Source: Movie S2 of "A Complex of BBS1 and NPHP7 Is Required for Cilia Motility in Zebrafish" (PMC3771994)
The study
The authors use morpholinos to knock down bbs1 and nphp7.2, alone or together, in zebrafish embryos, and examine the kidney (pronephros), body form, organ laterality and cilia.

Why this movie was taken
It is a control embryo, without knockdown of either gene, for comparison with morphants; the methods say controls received p53 morpholino. It shows the posterior part of the pronephric tubule in a living Tg(βact:Arl13b-GFP) embryo at 55 hpf, in which GFP labels cilia (shown in greyscale, bright on dark). The embryo was treated with BDM to remove interference from blood flow and mounted in agarose. Single panel, live confocal imaging with a 25x objective, acquired at 30 frames per second and replayed in real time; the file has 60 frames, so about 2 s if no frames were dropped. No clock is printed. Scale bar 10 µm. The direction of the cloaca in the image is not stated.

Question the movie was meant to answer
What do the cilia inside the posterior pronephric tubule of a control embryo do over time, and do they move?

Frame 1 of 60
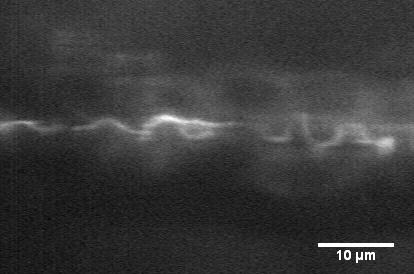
The posterior pronephric tubule is a narrow epithelial tube that carries filtrate from the glomerulus toward the cloaca. Its lining cells project cilia into the lumen, and Arl13b-GFP, carried in the ciliary membrane, outlines them while the cell bodies stay nearly dark. In other work on zebrafish, these cilia are motile: axonemal dyneins slide microtubule doublets, bends travel along each cilium, and the beat helps push fluid onward. Impaired motility or ciliary structure commonly leads to dilated tubules and cysts. BDM inhibits myosin and stops the heart, removing blood-flow disturbance without directly targeting dynein. This control embryo sets the baseline against which bbs1 and nphp7.2 morphants can be judged.

Here the cilia lie lengthwise in a strip only about 3–4 µm deep, probably confined by a slender, undilated lumen, although the walls are not labelled. They are bent into waves: shallow crests roughly 8–11 µm apart along one stretch, steeper and tighter bends in the neighbouring stretch. Two strands separate and rejoin in a small loop, so cilia probably overlap, and individual lengths cannot be read. The bright knob may be a ciliary end or cilium seen end-on. Such bends suit active beating, but immotile cilia can also be curved; only later frames can show movement.

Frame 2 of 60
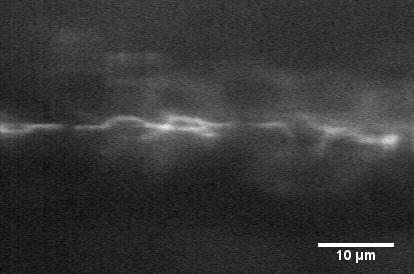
The cilia are beating: within about 33 ms they change shape along the whole row, which makes the immotile-but-curved alternative very unlikely. The hazy surrounding tissue holds its position and the bright knob shifts by less than 1 µm, so neither a heartbeat nor drift of the embryo explains the change. Dynein-driven sliding in the axonemes is the probable motor.

In the better-resolved stretch, the crest lies about 3 µm nearer the knob, roughly a third of a wavelength, while the steep bends beside the knob have largely flattened. The loop has reshaped into an arched strand over a straighter one, supporting several overlapping cilia rather than one.

The true direction of wave travel remains open. Zebrafish pronephric cilia have been reported to beat near 20 Hz, too fast for 30 frames per second to follow, so the apparent step could equally be about two thirds of a cycle the other way.

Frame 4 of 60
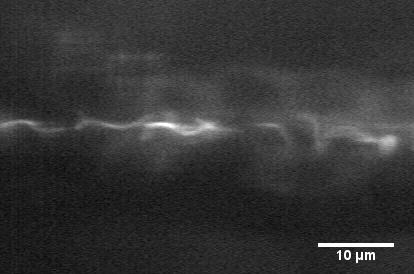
The cilia keep beating, and waves are being re-formed along them rather than a bend springing back once. In the better-resolved stretch, crests step about 1–3 µm toward the knob in each of the two 33 ms intervals, near a quarter wavelength. This steady step implies regular bending, but it fits either roughly 8 Hz toward the knob or roughly 22 Hz away from it; the second is close to the reported rate.

The cilia nearer the knob steepen into a U-shaped bend, then return to a hooked form resembling the one 67 ms earlier, with one hook now standing almost across the tube. Its reach of about 5 µm suggests a slightly deeper lumen here than my first 3–4 µm estimate. The knob moves more than 1 µm and partly returns while the tissue stays still, so it probably belongs to a beating cilium. The looped strands merge into one bright wave, perhaps neighbouring cilia bending together, or simply overlapping in view.

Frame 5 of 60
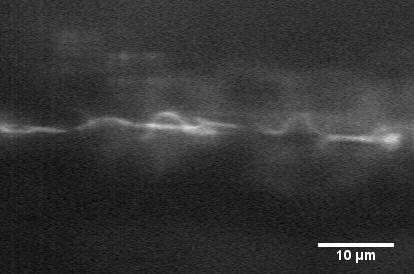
At least two cilia in the bright group are beating along different paths. The strands that had merged part again, one arching nearly 2 µm above a straighter partner. This weakens my idea that they were bending together: they more likely crossed or briefly aligned, although neighbours beating at the same rate but out of phase would also look like this. The arched form resembles the one seen 100 ms earlier, as expected of a repeating beat.

In the adjoining stretch, the best-resolved crest lies about 2–2.5 µm nearer the knob, between a quarter and a third of a wavelength, so the two candidate rates stay near 8–10 Hz toward the knob or 20–22 Hz away from it. The next cilium out has nearly flattened, so bending is not uniform along the row. Near the knob, the hook across the lumen has given way to an S-shaped bend, and the strand joining the knob has straightened. The surrounding tissue stays still, supporting bending by the cilia themselves.

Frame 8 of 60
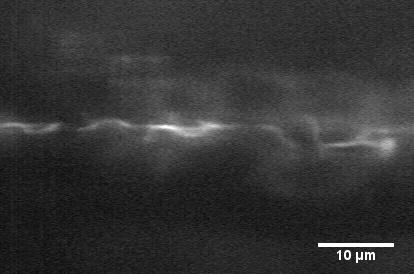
The cilia share the tubule but appear to beat at different rates. In the best-resolved stretch the wave moves about 2.5–3 µm toward the knob, a new crest appears behind it, and after 100 ms its shape and position nearly match the start. That three-frame return fits about 10 Hz toward the knob or 20 Hz away, refining the earlier estimates. The end of this cilium farther from the knob stays within about 0.3 µm while bends grow out beyond it, so it is probably the base. Bends in motile cilia usually travel from base to tip, which favours the toward-knob reading: about 10 Hz, or near 40 Hz if more than a whole beat passes between frames.

The neighbour farthest from the knob instead alternates between nearly flat and S-shaped, repeating every 67 ms, as does the faint cilium between the bright group and knob. Both suggest about 15 Hz, a rate at which two samples per beat cannot reveal wave direction. The earlier flattening was therefore one beat phase rather than weaker bending.

In the bright group, the arch shifts toward the knob and then merges into a single wave. The knob's strand bends and straightens, ending beside a second faint strand, so cilia probably overlap there too. Unequal rates argue against strict synchrony, although they could still jointly drive fluid, which is not visible here.

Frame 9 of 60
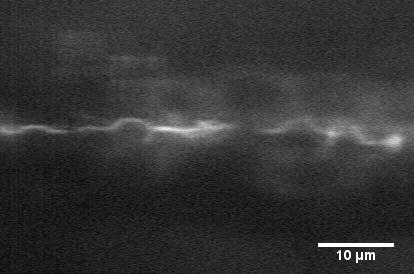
The cilia continue beating at different phases and probably different rates. In the best-resolved stretch, the crest advances another 2.4 µm or so toward the knob, again about a third of a wavelength, so roughly 10 Hz toward the knob or 20 Hz away both still fit. Its outer neighbour instead nearly inverts, with a low crest where a trough lay 33 ms ago. The faint cilium beyond the bright group also reverses from sloping downward to arching upward. Half-cycle reversals support about 15 Hz for both, though one interval cannot exclude an alias.

Near the knob, the hook across the lumen gives way to a chain of waves, and the straight strand acquires a steep bend. The knob shifts about 1 µm with it, supporting its attachment to a beating cilium. A new bright spot with a short side branch probably marks overlapping cilia, or a segment turning along the viewing axis. In the bright group, the split strands draw close together, probably another beat phase.

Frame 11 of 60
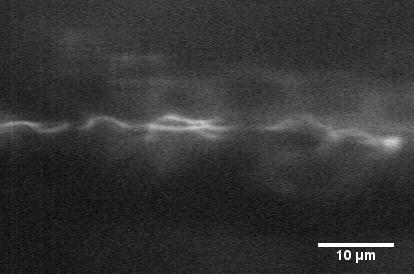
The cilia keep cycling through their own beats. The faint one between the bright group and the knob goes from arched to steeply sloping and back to arched within 67 ms, strengthening the case for about 15 Hz. The outermost neighbour also recovers a wave after two frames, but with its crest nearly 2 µm farther from the knob and a deeper bend, so its rate is only approximately 15 Hz. In the best-resolved stretch, a trough replaces the crest, then the new crest advances only about 1.4 µm. Earlier notes made these steps too uniform, although the three-frame return still roughly holds.

The bright group reopens into an arch over a straighter strand, with a third branch toward the knob, suggesting two or perhaps three crossing cilia. A short stub beneath its other end stays put throughout; it is probably a ciliary base anchored in the epithelium. Near the knob, a steep hook forms and then nearly flattens, as expected of a large-amplitude beat.

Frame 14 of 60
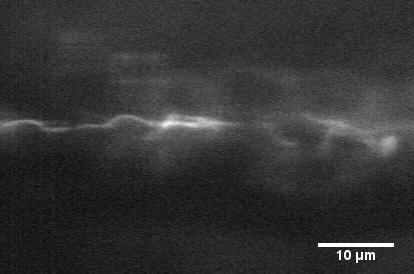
The cilia keep beating, but their rhythm is less regular than I described. In the best-resolved stretch the crest moves about 2 µm toward the knob, then only about 0.5 µm in each of the next two 33 ms intervals, and after 100 ms it has not returned to its starting place. This breaks the three-frame return. The cilium may have slowed, or sped up toward the frame rate so that it only seems to stall; 30 frames per second cannot separate these.

The outermost cilium flattens and recovers a similar crest after three frames rather than two, so my 15 Hz estimate for it no longer holds. The faint cilium between the bright group and knob still flips between arched and downward-sloping every frame, so about 15 Hz remains plausible there.

The bright group's strands merge into one broad arch, part into two, then collapse almost flat, consistent with separate cilia whose bends only briefly line up. Near the knob, a bend about 4 µm deep forms and straightens within two frames.

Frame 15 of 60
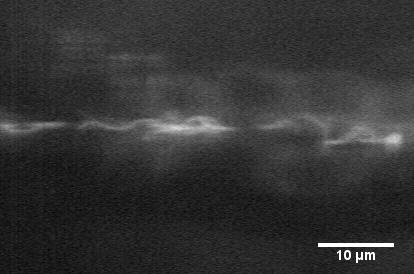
The cilia beat on, and the apparent stall in the best-resolved stretch was brief. Its crest advances about 2–2.5 µm toward the knob, near a third of a wavelength again, with a new, lower crest about 7 µm behind it. The two short steps therefore probably reflect a momentary change in beat rate or waveform rather than a cilium stopping, and true wave direction stays unresolved. The outermost cilium inverts, a trough replacing its crest.

In the bright group, the nearly flat strands part and an arch rises about 1 µm over a straight partner, so the collapse was only a beat phase. The stub beneath keeps its place, as an anchored ciliary base should. The faint cilium flips once more from downward-sloping to upward, still consistent with about 15 Hz.

Near the knob, a sloping strand becomes a sharp step about 3 µm across the lumen, leading into a straighter segment. The knob shifts about 1 µm with it while the tissue holds still, again pointing to ciliary bending.

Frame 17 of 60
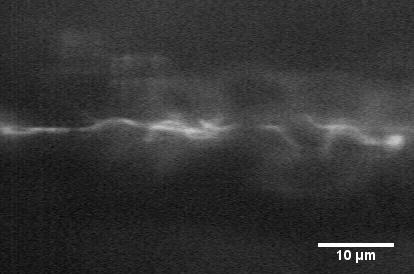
The cilia keep beating, and the region near the knob now shows that at least two of them share the lumen there. The sharp step becomes a chain of tight bends about 4 µm deep and 5–6 µm apart, then within 33 ms a broad arch with one strand joining from above and a leg dropping below it. A single unbranched axoneme cannot fork, so these are probably crossing cilia. The knob swings about 1 µm and returns in two frames, as a part carried by a beat would.

The faint cilium goes from sloping upward to a low trough to a steep downward slope, without returning after 67 ms; this breaks its alternation, so my 15 Hz estimate there was too firm. In the best-resolved stretch the crest advances roughly 1 then 2.5 µm toward the knob, so uneven steps persist, while the outermost cilium forms a wave and flattens. The bright group closes into one strand, then splits again, around its fixed stub.

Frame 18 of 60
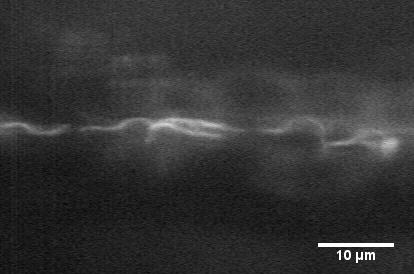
The cilia keep bending, and the bright group now shows where one of them is probably rooted. The fixed stub curves smoothly into the lower strand, as expected of a cilium rising from its epithelial base and turning along the tube. A separate strand arches about 1 µm above it and seems to run on from the best-resolved stretch, so that cilium may reach into the bright group rather than end beside it. Its crest advances about 3 µm toward the knob, again near a third of a wavelength, while the outermost cilium turns from nearly straight to S-shaped.

The faint cilium swings up from its steep downward slope and meets a second strand high in the lumen; together they trace an arch nearly 4 µm high. The second strand is probably another cilium, because its upper end stood in the same place 33 ms ago while the faint cilium lay well below it. It now drops almost straight down, landing where a leg stood in the last frame. That shared foot may be another base, or just a crossing point. Beyond it the broad arch has dropped into a low strand that forks before the knob, supporting overlapping cilia there. The knob moves about 1 µm or less with them.

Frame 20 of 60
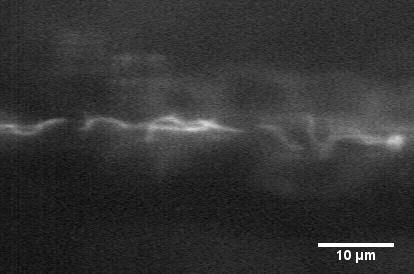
The cilia keep beating, and another anchoring point now looks likely. The foot I called either a base or a crossing holds its place to within about 0.5 µm while everything above it reshapes: an arch with a straight leg becomes a U-bend about 4 µm deep, then a V with a smoother strand running to the knob. A fixed foot favours a ciliary base there, though the several faint strands meeting at it still overlap.

As that strand straightens, the knob shifts about 1 µm away from the foot, so it probably marks the far end or a distal segment of a cilium, which reaches farther when less bent.

The outermost cilium shows its clearest wave yet, the crest stepping about 2.5–3.5 µm toward the knob in each interval, between a third and a half of a wavelength, faster than its neighbour at this moment. The neighbour first nearly inverts as a new low crest forms near its base, then advances only about 1 µm, so its steps remain uneven. In the bright group, two straight strands become crossed waves, while the stub stays fixed.

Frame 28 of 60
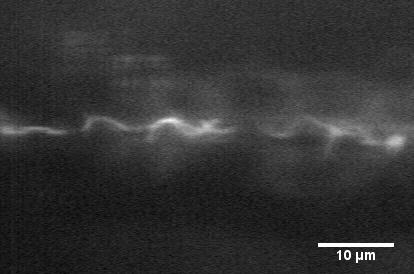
The cilia keep beating, and the reach near the knob now looks like at least two cilia rooted on opposite sides of the lumen. The lower foot stays within roughly 1 µm while its strand runs to the knob, at one moment almost straight for about 9 µm. A second strand repeatedly slopes down from a nearly fixed point about 4 µm across the tube, probably another base. Their crossing would explain the earlier forks and the Y-shape now. The knob pulls in less than 1 µm when this region bends deeply, little for a fixed-length cilium lying in the focal plane, so I was too confident that it is the distal end.

The best-resolved cilium returns to nearly the same shape after 133 ms, twice running, instead of the 100 ms noted earlier. That fits about 7.5 Hz toward the knob or 22.5 Hz away, a modest rate change in either case. The bright group does not repeat its shape with it, so lockstep beating remains unsupported.

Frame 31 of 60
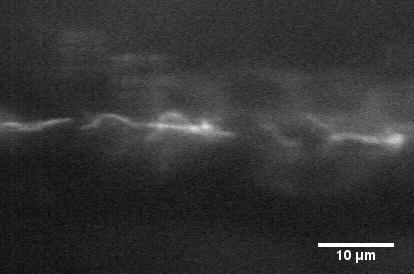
The cilia keep beating while the best-resolved one briefly seems to stall: its crest moves less than 0.5 µm per 33 ms interval, then about 1 µm. Its outer neighbour's crest meanwhile advances about 3–4 µm toward the knob each time, so the two do not share a steady rate. The stalled cilium may have slowed or sped up to near 30 Hz, which would look the same here.

In the bright group, an arch about 9 µm farther along, roughly one wavelength, also hardly shifts while the strand beneath it straightens. This supports the best-resolved cilium reaching into that group, though a synchronised neighbour could do the same.

The faint cilium flips every frame again, fitting about 15 Hz intermittently. Near the knob, the upper strand steepens almost to vertical, then slopes again as the lower one straightens. Its upper end stays within about 1 µm, favouring a base, but the faint cilium meets it in alternate frames, so it could be a crossing.

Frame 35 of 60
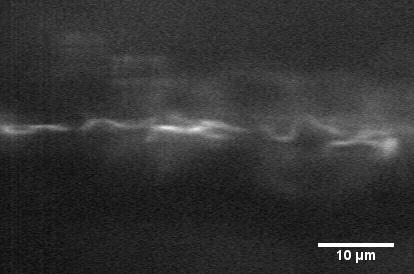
The cilia keep beating, and two of them again reverse on every frame. The outermost cilium alternates between a crest and a trough rising toward its neighbour, and the faint cilium between a raised, flatter form and a U-bend, each nearly repeating after 67 ms. About 15 Hz is again the simplest fit for both, though other aliases remain possible.

The best-resolved cilium leaves its apparent stall unevenly, its crest stepping about 1.5, 0.6, then 2.4 µm toward the knob, with a new crest near the starting place after 133 ms. The arch in the bright group meanwhile stays put for two intervals before flattening into crossing strands, which weakens my idea that this cilium extends there.

Toward the knob, the faint U-bend rises in alternate frames to meet the supposed upper base, so the two look like one strand. In the frames between, the faint cilium ends free below it while the upper strand still starts at the same point. A base on that side, met or crossed by the swinging end of the faint cilium, therefore fits better than one continuous wave. The stub and lower foot also remain nearly fixed, as anchored bases should.

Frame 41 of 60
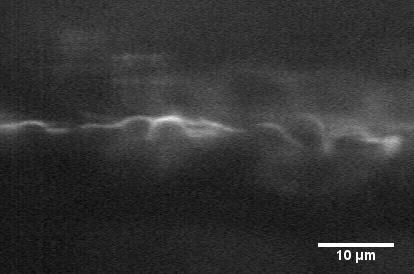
The cilia keep beating, and two about 30 µm apart now share a repeat time. The best-resolved cilium nearly regains its shape after 133 ms in three successive comparisons, while the strand between the lower foot and the knob straightens, arches and straightens again over the same interval. They may beat at similar rates (about 7.5 or 22.5 Hz), which does not require coupling.

The outermost and faint cilia at first reverse every frame, then both slip by roughly half a cycle at nearly the same moment before reversing again. A missed frame is unlikely, because the best-resolved cilium keeps its 133 ms return straight through the slip. The two may have briefly slowed or sped up together, but one coincidence does not show coordination.

In the bright group, an upturned end persists for about two frames before a broad arch returns. The fixed stub now curves up into that arch, not the lower strand as I described earlier. It still looks like a base, but which strand it roots is uncertain.

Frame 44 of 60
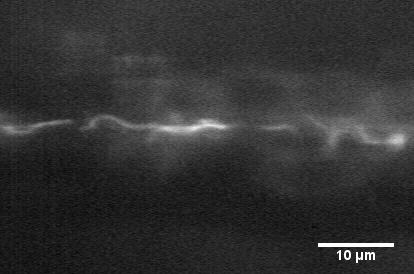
The cilia keep beating, and the slip seen earlier does not recur. The outermost cilium alternates between crest and trough, and the faint one between sloping and nearly flat, on every frame, so about 15 Hz again fits both without showing that they are coupled. The best-resolved cilium forms a new bend close to its base: the crest steepens while moving only about 0.2 then 1 µm toward the knob. This is not another stall, since the trough ahead keeps advancing and the 133 ms return holds; bends seem to grow almost in place near the base before they travel on.

In the bright group, an arch over a straighter strand droops toward the knob, then collapses into one shallow wave. The stub's foot stays fixed while its upper part tilts from near-vertical to sloping, as the proximal part of a rooted cilium would, so one cilium may explain its joining arch and lower strand in turn.

Near the knob, the strand deepens from nearly straight to a steep crest, yet the knob moves about 1 µm away from the fixed lower foot. That further weakens the distal-end reading, unless bending occurs out of focus.

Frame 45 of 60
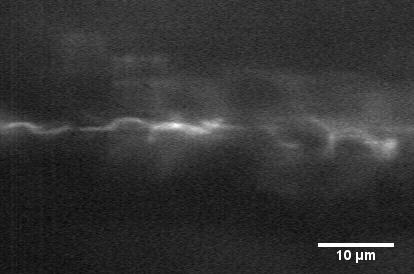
The cilia keep beating, and the bend that grew near the base of the best-resolved cilium now travels on: its crest moves about 3 µm toward the knob, roughly a third of a wavelength, leaving a nearly straight segment behind next to the base. A bend that forms near a fixed end and then leaves it is what base-to-tip propagation would look like, though 30 frames per second cannot prove the direction. The outermost cilium inverts from trough to crest and the faint one drops from nearly flat to a downward slope, both still fitting about 15 Hz.

In the bright group, the shallow wave becomes an arch and trough, and the stub reappears at its usual site, now curving into the arch; this fits one rooted cilium.

Near the knob, the lower foot holds while the strand beyond its crest slopes more gently, yet the knob pulls in about 1 µm and broadens. This again argues against a simple distal end; the knob may be a segment turning through the focal plane, or overlapping cilia.

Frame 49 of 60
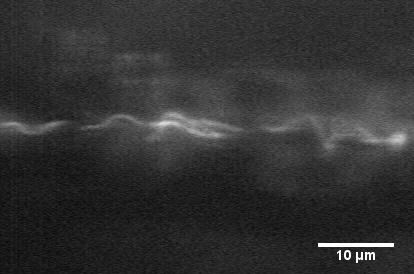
The cilia keep beating, and the bright group now gives its clearest sign of holding two of them: an arch opens over a straighter strand, then both form parallel waves about 1 µm apart. Neighbours can synchronise through the fluid, but one matched phase could be chance.

The faint cilium breaks its alternation, falling again after 100 ms, while the Y-shape near the knob also returns after about 100 ms (roughly 10 or 20 Hz there). The faint cilium twice rises to the fixed upper point, from which another strand drops to the lower foot, so the two join into one arch. When the faint cilium falls, the upper strand still hangs from its own place, so the arch is probably two cilia meeting, not one rooted at the foot. The knob lies farthest out when its strand is bent, not when it is straight, again unlike a simple distal end.

The best-resolved cilium nearly regains its shape after 133 ms despite uneven steps. Its outer neighbour alternates every frame, but the pattern creeps about 0.7 µm away from the knob per 67 ms, so its rate is probably slightly off 15 Hz.

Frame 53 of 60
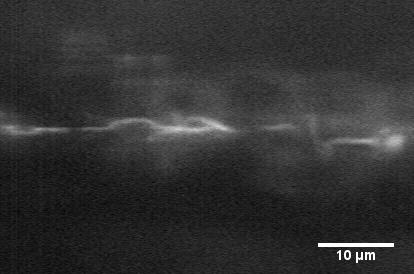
The cilia keep beating, and the bright group's matched waves last only one frame: the strands cross within 33 ms, then form an arch over a straighter partner. That favours brief phase alignment over synchrony. The arch's crest stays put for about 67 ms, then appears about 4 µm nearer the knob.

The faint cilium again reverses on every frame, between nearly flat and steeply downward, fitting about 15 Hz. Its end nearer the bright group hardly moves and its swing widens along its length, so it is probably rooted there, with its tip toward the knob. The steep strand beyond it hangs from the fixed upper point throughout, sloping or upright, and is separate from the faint cilium in most of these frames, which again favours two cilia. The strand reaching the knob follows neither; it flattens over 133 ms from waves to a nearly straight segment about 7 µm long, suggesting another cilium or bending out of focus.

The best-resolved cilium's crest merges into the bright group, then re-forms behind, with a return nearer 100 ms than 133 ms this time. Its outer neighbour still alternates but ends nearly flat, so its waveform varies too.

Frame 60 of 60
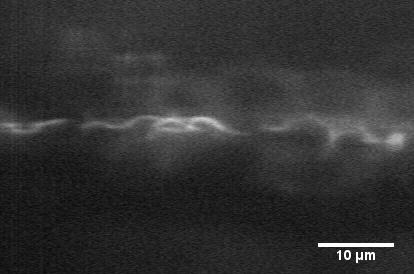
The cilia are still beating as the movie ends. The best-resolved one nearly regains a crest position every 100 ms, twice running, fitting about 10 or 20 Hz, although its steps still range from about 0.1 to 4 µm. Its outer neighbour loses its alternation, probably through drifting phase.

In the bright group, crowded strands twice open into separate waves on alternate frames, while the stub stays fixed, as an anchored base should. The faint cilium twice rises to the fixed upper point and appears to continue toward the lower foot, but between these moments it ends free, so it is probably meeting the cilium rooted there. The strand to the knob resumes deep bending, so its flattening was temporary.

Over about 2 s, this control tubule keeps a slender cilia-filled path and sustained motility, with no lasting arrest. The ends that stay fixed lie on the side away from the knob, and bends grow out from them, so travel toward the knob is the likelier wave direction. Rates and lockstep remain unresolved at 30 frames per second, and fluid transport was not observed.

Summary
Epithelial cells of the posterior pronephric tubule project motile cilia into a narrow lumen. Arl13b-GFP marks the ciliary membrane, so bends of the underlying axoneme become visible; dynein is the probable motor. From the first interval (0–0.03 s) to the last (1.97 s), the cilia change shape repeatedly while the surrounding tissue stays still. They lie lengthwise and overlap, and their waves fill a slender path about 3–5 µm deep. The best-resolved cilium's bends step toward the knob in nearly every interval, about a quarter of a cycle on average. It returns to a similar shape every 100–133 ms, most regularly from 1.1 to 1.6 s, with brief apparent stalls near 0.4 and 0.95 s. Its outer neighbour and the faint cilium often reverse on alternate frames, but not throughout. In the bright group, strands separate, cross and briefly align. Five points stay nearly fixed and are probably ciliary bases: the outer end of the best-resolved cilium, the stub, the near end of the faint cilium, and two on opposite sides of the lumen before the knob. In other work, pronephric cilia lie along the duct and beat in a wave directed toward the cloaca (PMC1781496); flow is not visible here.

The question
The movie clearly shows that control cilia move: they beat continually for about 2 s, without lasting arrest. Frames 1 and 2 establish movement, and frames 9, 18, 41 and 60 show different wave shapes along the same path. Fixed bases beside moving strands, clear in frames 18 and 41, support active bending over drift.

How they beat is only partly answered. At thirty frames per second, the best-resolved cilium could bend toward the knob at roughly 7–10 Hz, away from it at 20–23 Hz, or toward it at 37–40 Hz. Its fixed end lies away from the knob and bends grow from there, so the usual base-to-tip travel favours the toward-knob readings, but this is inference. Coordination is unproven. One control embryo cannot show what either gene does, and p53 morpholino alone has no untreated comparison here.

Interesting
1. All five fixed ends lie on the side of their cilia away from the knob (frames 18, 31, 41). The cells may be planar-polarised so that cilia tilt along the tubule, perhaps toward a cloaca on the knob side. In another control embryo of this study, several posterior cilia also fan out from fixed ends in one shared direction. Confidence is fairly high for anchoring, moderate for shared tilt and low for the cloacal side. Imaging basal bodies with centrin, with the cloaca marked, and tracking injected dye would test it.

2. Neighbouring cilia change phase relative to one another, and apparent rates vary. They may beat independently with only passing fluid coupling, or the bright group may be a tuft from one multiciliated cell, since tufted and single-cilium cells share the distal duct (PMC1781496). High-speed imaging of wild-type 5-day tubules shows coordinated sinusoidal waves (PMC7112233). I am fairly sure lockstep is not sustained here, but unsure about rates, because aliasing could mimic stalls. Recording at 250 frames per second or more, with phase analysis and changed fluid viscosity, would test coupling.

3. The bright knob persists and shifts by 1 µm or so with nearby strands, yet its reach does not follow their straightening. It could be Arl13b-rich membrane, a swollen segment, the overlapping ends of two cilia, or one seen end-on. Confidence in any one is low. The reporter may also shape what we see: in Kupffer's vesicle, extra Arl13b lengthens cilia and makes their beat more helical without changing its rate (PMC5383854). Rapid volumetric imaging, then acetylated-tubulin staining or electron microscopy, would distinguish the readings; lower Arl13b-GFP expression would test for a reporter effect.

